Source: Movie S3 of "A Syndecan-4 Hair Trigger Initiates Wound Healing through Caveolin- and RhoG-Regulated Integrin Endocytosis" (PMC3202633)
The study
The authors ask how fibroblasts sense the matrix protein fibronectin through the receptor syndecan-4, how this affects the adhesion receptor α5β1-integrin, and whether the small GTPase RhoG has a part in cell migration and skin wound repair. They use cultured fibroblasts and keratinocytes, and mice.

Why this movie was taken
It compares migration of immortalized human fibroblasts with normal or reduced RhoG. Top panel (A): cells transfected with a non-targeting control siRNA. Bottom panel (B): cells transfected with siRNA against RhoG. The cells move over a fibrillar matrix laid down by other fibroblasts, which were then removed; it serves as a model of the wound environment. Cells had spread for 4 h before filming. The images look like label-free transmitted light, and the two panels differ in contrast and background. Coloured lines appear to be the tracked paths of individual cells, not a fluorescent marker; no colour key is given. One frame every 10 min for 10 h (60 frames). No clock or scale bar is visible in the frames supplied.

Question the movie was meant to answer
Does reducing RhoG change how fibroblasts migrate over a fibrillar matrix, and if so, in what way?

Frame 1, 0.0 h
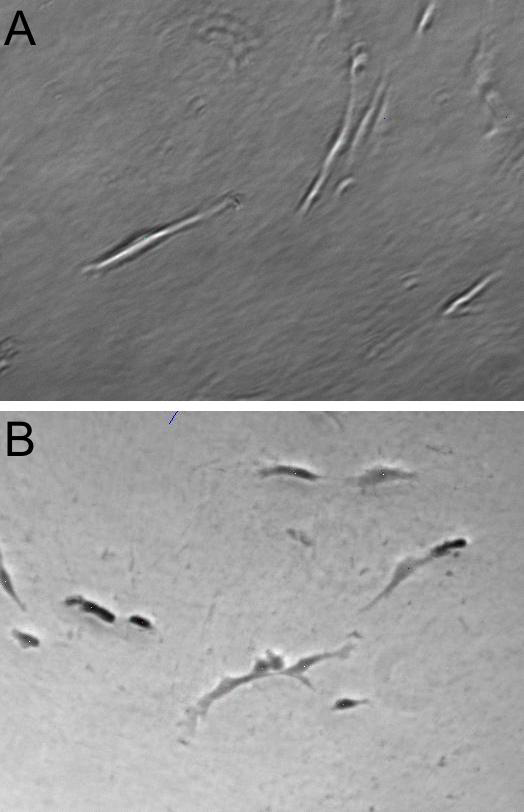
Fibroblasts are about to crawl over a meshwork of fibronectin-rich fibrils left by earlier fibroblasts, much as they enter a wound bed. In other work, α5β1-integrin and syndecan-4 bind fibronectin together: the integrin couples the fibrils to actin and bears traction, while syndecan-4 signals through PKCα to Rac1, helping confine protrusion to the cell's ends so that it follows a fibre. To advance, a cell must also release and recycle its adhesions. RhoG, a Rac relative, can activate Rac1 through ELMO–DOCK180 and influences membrane uptake, so its loss could alter protrusion, integrin turnover, or both. The experiment tests whether depleting it changes speed, persistence or direction.

After 4 h of spreading, the control cells are already polarized into slender spindles, and several share a similar slant, probably because they align with the underlying fibrils. The RhoG-depleted cells have also attached and many have elongated, so RhoG knockdown has not abolished adhesion or polarity. Their shapes are more mixed, from short, compact bodies to long cells with side processes, though some of these may be overlapping neighbours. With few cells and different optics, that contrast is only suggestive. The tracks have barely begun, so migration cannot yet be compared.

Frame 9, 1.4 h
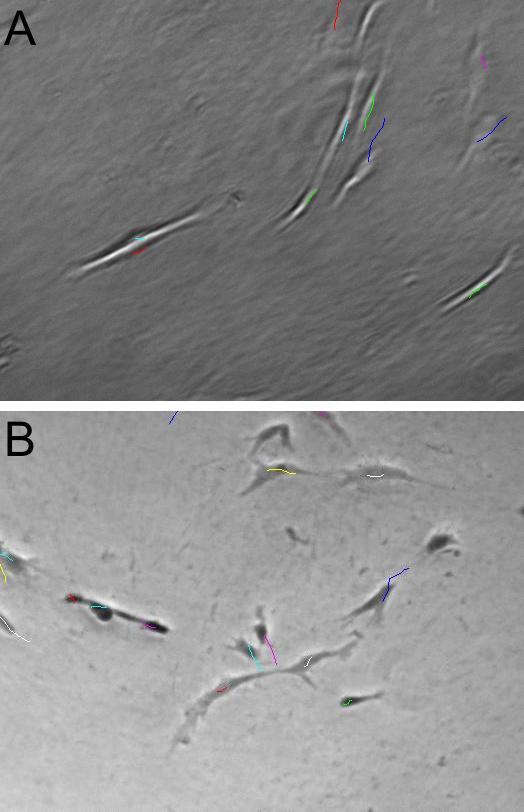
Control fibroblasts are sliding along their own long axes: they stay spindle-shaped and their short tracks are nearly straight. One small cell beside the slanted group elongates and travels parallel to its neighbours, as expected if shared fibrils guide protrusion and traction. Others barely advance, so alignment does not guarantee speed.

RhoG-depleted cells can also move, but less uniformly. Two compact cells lying against the long arched one spread and crawl away across its axis, showing that some of the apparent side processes were separate cells; they might be recent daughters re-spreading. A tapered cell pulls away from its compact neighbour, turns and forks at its front, and a cell near the top bends into two arms. Elsewhere, compact cells stretch thin processes along one line, so alignment is not lost. Competing protrusions could reflect poorly confined Rac1 activity or altered adhesion turnover, but neither is visible. RhoG loss has not stopped migration; an effect on persistence remains tentative.

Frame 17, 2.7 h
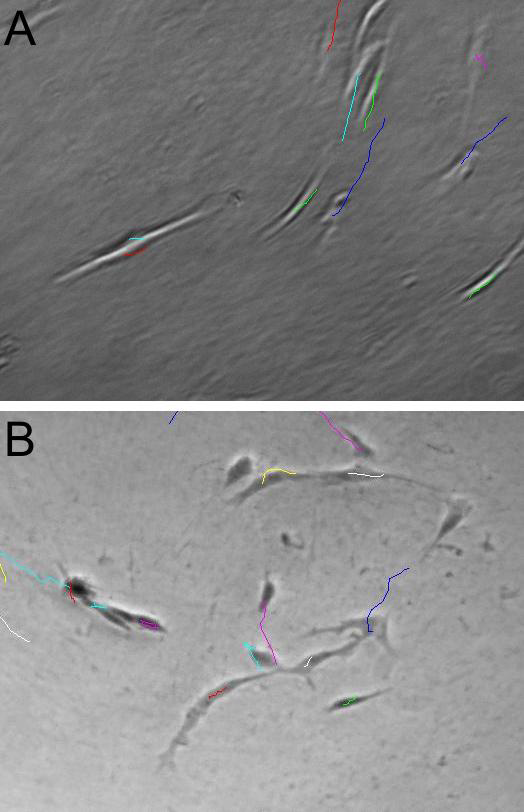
The control fibroblasts keep moving along their long axes. In one long spindle, the lower tail releases abruptly between 2.0 and 2.2 h and the body springs up along its own line. So fast a shift probably reflects failed rear adhesions and recoil under actomyosin tension rather than steady crawling. A smaller neighbour glides steadily the other way, so the shared axis, presumably set by fibrils, does not dictate direction.

The RhoG-depleted cells also polarize and travel, but several turn off line. The forked cell swings sharply toward the arched cell's tip and keeps competing arms. One of the two cells that left the arched cell doubles back, while the other bends early, then runs fairly straight. The two-armed cell drops an arm and compacts, so rear release still works. A cell arriving from the left meets the aligned row and bunches with its end cell; contact may explain that stall. Another crosses the upper area almost straight, so reduced persistence remains suggestive, not uniform.

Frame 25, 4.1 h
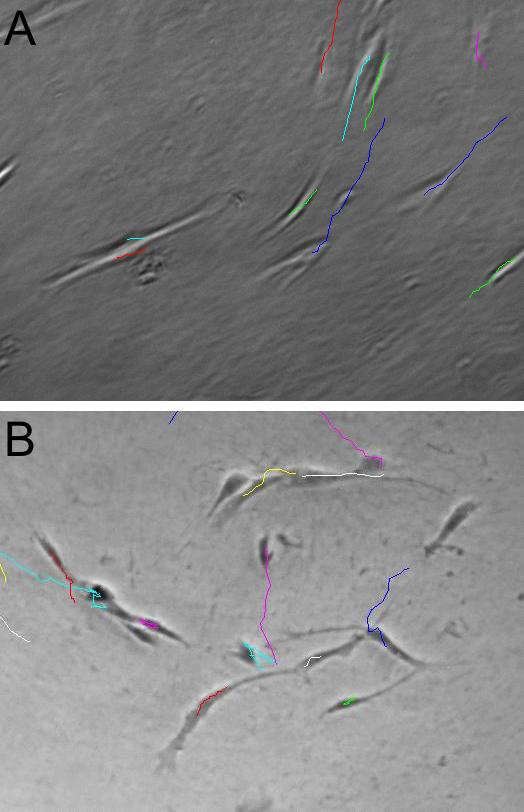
The control fibroblasts continue to crawl along their long axes. The central small cell and the one to its right both advance down the shared slant on nearly straight tracks, while the lower-right spindle slides steadily the opposite way. The longest spindles barely advance, perhaps because strong adhesion at both ends balances traction.

The RhoG-depleted cells split into those that advance and those that dither. Beside the arched cell, the compact cell that had doubled back reverses repeatedly and gains almost no ground. Its former neighbour runs straight until about 3.2 h, then stalls on reaching a small curved body. The forked cell turns again, building one arm toward the lower right while keeping a thin one behind. The upper traveller turns and stalls against the long upper cells, and another cell elongates and crawls out of the bunched row, so contact probably explains some stops and turns. Yet the two long upper cells glide persistently along their axis. Depletion therefore spares the motility machinery; unstable choice of leading end, perhaps through Rac1 or integrin turnover, remains a guess.

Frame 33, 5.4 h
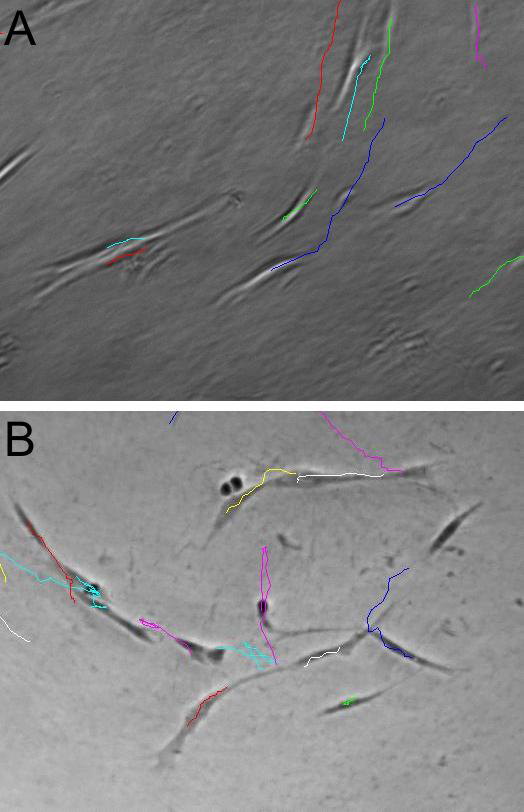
The RhoG-depleted fibroblasts keep motility but often switch direction. The cell that had stalled after its straight run puts a thin process out behind it by about 4.6 h, then its body follows back almost along its outbound track. It has swapped leading and trailing ends on what may be the same fibril; contact with the small curved body could have triggered this. The dithering cell now crawls toward the aligned row, whose end cell reaches out and advances to meet it. The forked cell instead commits to its lower-right arm and travels fairly straight.

An untracked cell beside the upper pair retracts, rounds by 4.7 h and splits into two by 5.4 h, so RhoG depletion permits division here. The arched "cell" is probably two cells end to end, since its two tracks diverge.

The control cells still slide along their axes, and one bends smoothly without reversing. The contrast increasingly suggests lower persistence with RhoG loss; Rac1 and integrin causes remain unseen.

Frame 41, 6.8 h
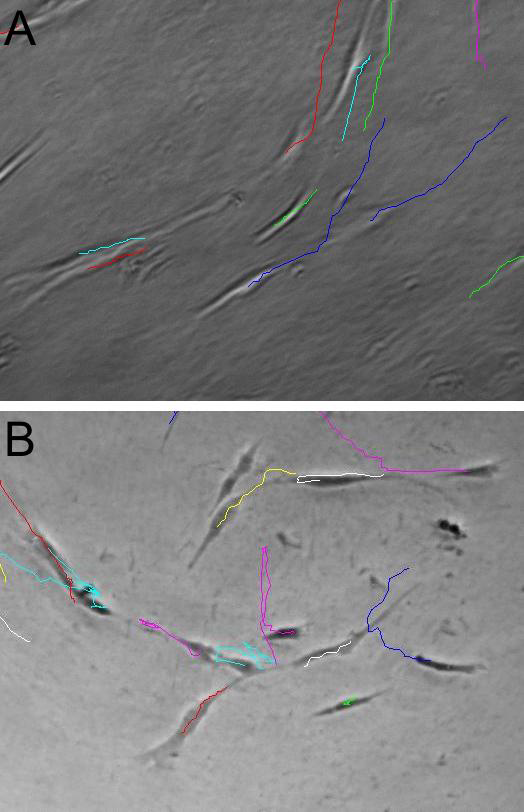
The RhoG-depleted fibroblasts keep changing which end leads, and local structure seems to steer some of the turns. The cell that retraced its path reaches the tip of a thin strand at about 5.4 h and by 5.9 h has swung almost at a right angle to crawl along it. The strand had been there since before 4.1 h, rooted where the forked cell's rear meets the arched pair, so it is probably that cell's old arm or a fibril beneath it, not the turning cell's own process. It disappears between 6.6 and 6.8 h, just as the forked cell frees its rear, so adhesion release still works. Another thin arm stays behind and probably belongs to the arched pair. The dithering cell meets the aligned row and heads back, and one of the upper pair, previously persistent, also reverses. Yet the stalled upper traveller resumes a straight run.

The earlier daughters flatten by 5.9 h and elongate away from each other, so adhesion can be lost and rebuilt after RhoG knockdown. Another spindle rounds by 5.8 h and pinches into two bodies by 6.6 h, still unspread.

The control cells mostly continue along their axes; the long spindles now creep forward together. One upper control cell edges backward, so reversal is not unique to depletion, just more frequent among these few cells.

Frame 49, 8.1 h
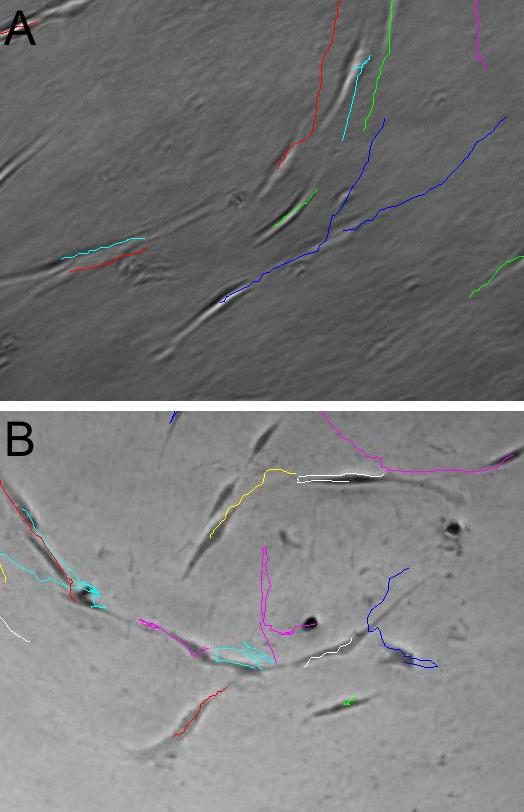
The RhoG-depleted fibroblasts keep losing and rebuilding their front. The once-forked cell collapses its long leading process within one frame, between 6.8 and 6.9 h, and stays compact until about 7.5 h. It then spreads from its former rear and crawls back along its own path, so its committed front was not stable. The collapse probably reflects lost front adhesions with actomyosin contraction. The cell that turned along the strand elongates again by 7.6 h, then is a dark, round body at 8.0 and 8.1 h; this could be mitotic rounding or detachment, and no division is visible yet. The spindle that pinched in two becomes one ragged, dark body by 7.1 h and has not respread, so its division may have failed or the cells may be dying.

Persistence survives in places: the upper traveller leaves along its straight line. The reversed upper cell thickens its old curved tail into a fan-tipped leading process by 8.1 h, so a former rear has become the front. The earlier daughters crawl apart, one away from the group, the other in line behind the lower-left member of the upper pair.

The control cells mostly keep direction. The central spindle slides on down the slant, a second one feeds into its path, and the paired long spindles creep forward together. Shared fibrils probably guide both groups, but the depleted cells hold one polarity less well.

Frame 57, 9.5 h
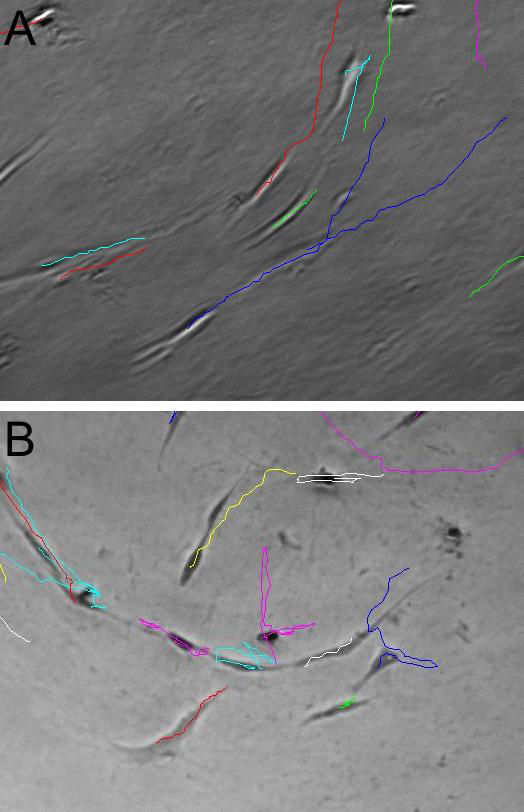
The RhoG-depleted fibroblasts still switch fronts. The cell that had rounded at 8.1 h re-spreads from the side facing its old path by 8.3 h and crawls back to its earlier corner by 8.8 h, where it stays compact. It had neither detached for good nor visibly divided, so transient loss of adhesion and spreading now seems likelier than mitosis. The reversed upper cell keeps its long leading process until 9.0 h, then is a short, ragged body one frame later, at 9.2 h, its front drawn back while its rear end holds. As in the once-forked cell, front adhesions probably gave way under actomyosin tension. The once-forked cell turns off its return path and stretches a new process toward a small neighbour. An end cell of the aligned row lets go of the dithering cell by 9.2 h, backs up, and reaches toward it again by 9.5 h.

Persistence is not lost everywhere: the lower-left member of the upper pair, with the daughter in line behind it, keeps its direction. So does the broad-fronted lower cell, whose thin link to its arched partner is gone by 9.2 h.

The moving control fibroblasts mostly hold their axis, though one upper cell is stalled. A control spindle at the field's edge draws its front back gradually over about an hour, and another rounds by 9.0 h and becomes two-lobed by 9.5 h, probably dividing. Front retraction is therefore not unique to depletion. With few cells tracked, RhoG depletion seems to impair directional persistence more than motility itself; integrin or Rac1 changes remain unseen.

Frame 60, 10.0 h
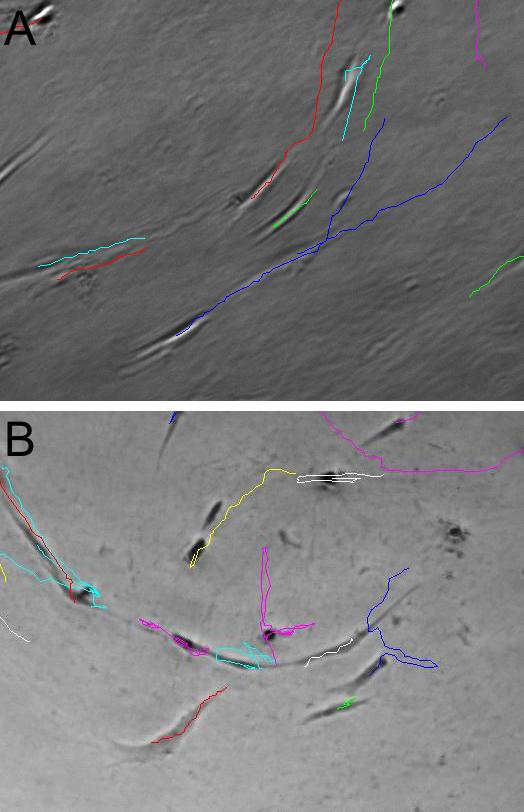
The RhoG-depleted fibroblasts lose polarity again, this time in the upper-pair member that had kept its direction and the daughter cell lined up behind it. The leading cell begins to edge backward by 9.8 h. By 10.0 h both cells have abruptly shortened within one frame, the daughter's long rear tail has withdrawn and a gap separates them. Their simultaneous recoil suggests they were mechanically linked, so one adhesion failure could have released tension in both; coincident contraction is also possible. The once-forked cell instead retracts its side corner and consolidates into a spindle, so front selection can still succeed.

The control fibroblasts advance along their axes: the central spindle and its follower keep the shared slant, while the upper cell remains stalled.

Over 10 h, depleted cells could adhere, polarize, migrate and divide, but more often reversed or turned. That supports impaired persistence, probably through adhesion or Rac1 control, which this movie cannot show.

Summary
Fibroblasts migrate by extending one end, gripping matrix fibrils through integrin adhesions, pulling with actomyosin and releasing the other end. In other work, syndecan-4 engagement activates RhoG, and RhoG triggers caveolar uptake of integrins (PMC4505459); such trafficking could help select and maintain the front. The movie shows only the resulting behaviour.

Control cells were already spindles at 0 h and mostly slid along their axes, probably guided by shared fibrils. One tail recoiled at 2.0–2.2 h. By 8.1–10.0 h the central cell and its follower had made long tracks down nearly the same slant, while the longest spindles crept and one upper cell backed up and stalled. One control cell rounded by 9.0 h and probably divided.

RhoG-depleted cells also adhered, polarized, travelled and divided (division by 5.4 h, with both daughters respreading; a second rounded cell pinched in two by 6.6 h but never respread). However, several forked or turned by 2.7 h, dithered by 4.1 h, retraced their paths by 5.4 h, and turned onto a pre-existing strand or reversed by 6.8 h. Front collapse and reversal continued to 10.0 h, although some cells still ran persistently.

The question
Yes: reducing RhoG appears to make fibroblasts less able to hold a direction, without abolishing migration. Sampled every 50 min, net displacement is at least 0.8 of path length in nine of ten control tracks, but below 0.5 in four of the seven depleted tracks that can be followed cleanly. The tracks at 5.4, 8.1 and 10.0 h show this best: most moving control cells leave gently bending paths, whereas several depleted cells leave doubled-back, zigzag or sharply angled ones. The farthest-travelling cells of each group cover similar total paths if the panels share a scale, so direction seems to change more than speed. The movie answers only partly. Few cells are tracked, one control cell reverses, some depleted cells run straight (0.9 or more), and local fibrils and neighbours may differ between panels. Nothing labels α5β1-integrin, Rac1 or RhoG, so the mechanism, the knockdown and its specificity remain untested here.

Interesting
Depleted cells often reverse along nearly their own outbound path (5.4, 8.1 and 10.0 h). Their axis sensing may survive while front–rear choice fails. Caveolin-1-depleted fibroblasts similarly shunt back and forth along fibres, with Rac1 no longer polarized (PMC4505459). I am moderately confident; imaging labelled fibronectin with a Rac1 biosensor, plus RhoG rescue, would test it.

Long processes collapse abruptly in depleted cells (6.8–6.9, 9.0–9.2 and 9.8–10.0 h). Their front adhesions may fail under tension, perhaps through altered integrin turnover. The collapses are clear, but the cause and link to RhoG are uncertain, since a control tail also recoils in one step and a control front draws back gradually (8.3–9.5 h). Labelled paxillin or α5-integrin with traction microscopy, with and without myosin inhibition, could separate adhesion failure from contraction.

Depleted cells in the aligned row, the dithering cell and one of the arched pair lie nearly end to end in an arc by 8.1–10.0 h, while the other arched cell crawls off and loses its link by 9.2 h. They might follow a common fibril, remodel matrix together or adhere to one another; overlap could mimic contact. Confidence in the cause is low. Labelled membranes, cadherin and fibronectin, laser severing of one cell, and sparse plating would discriminate.

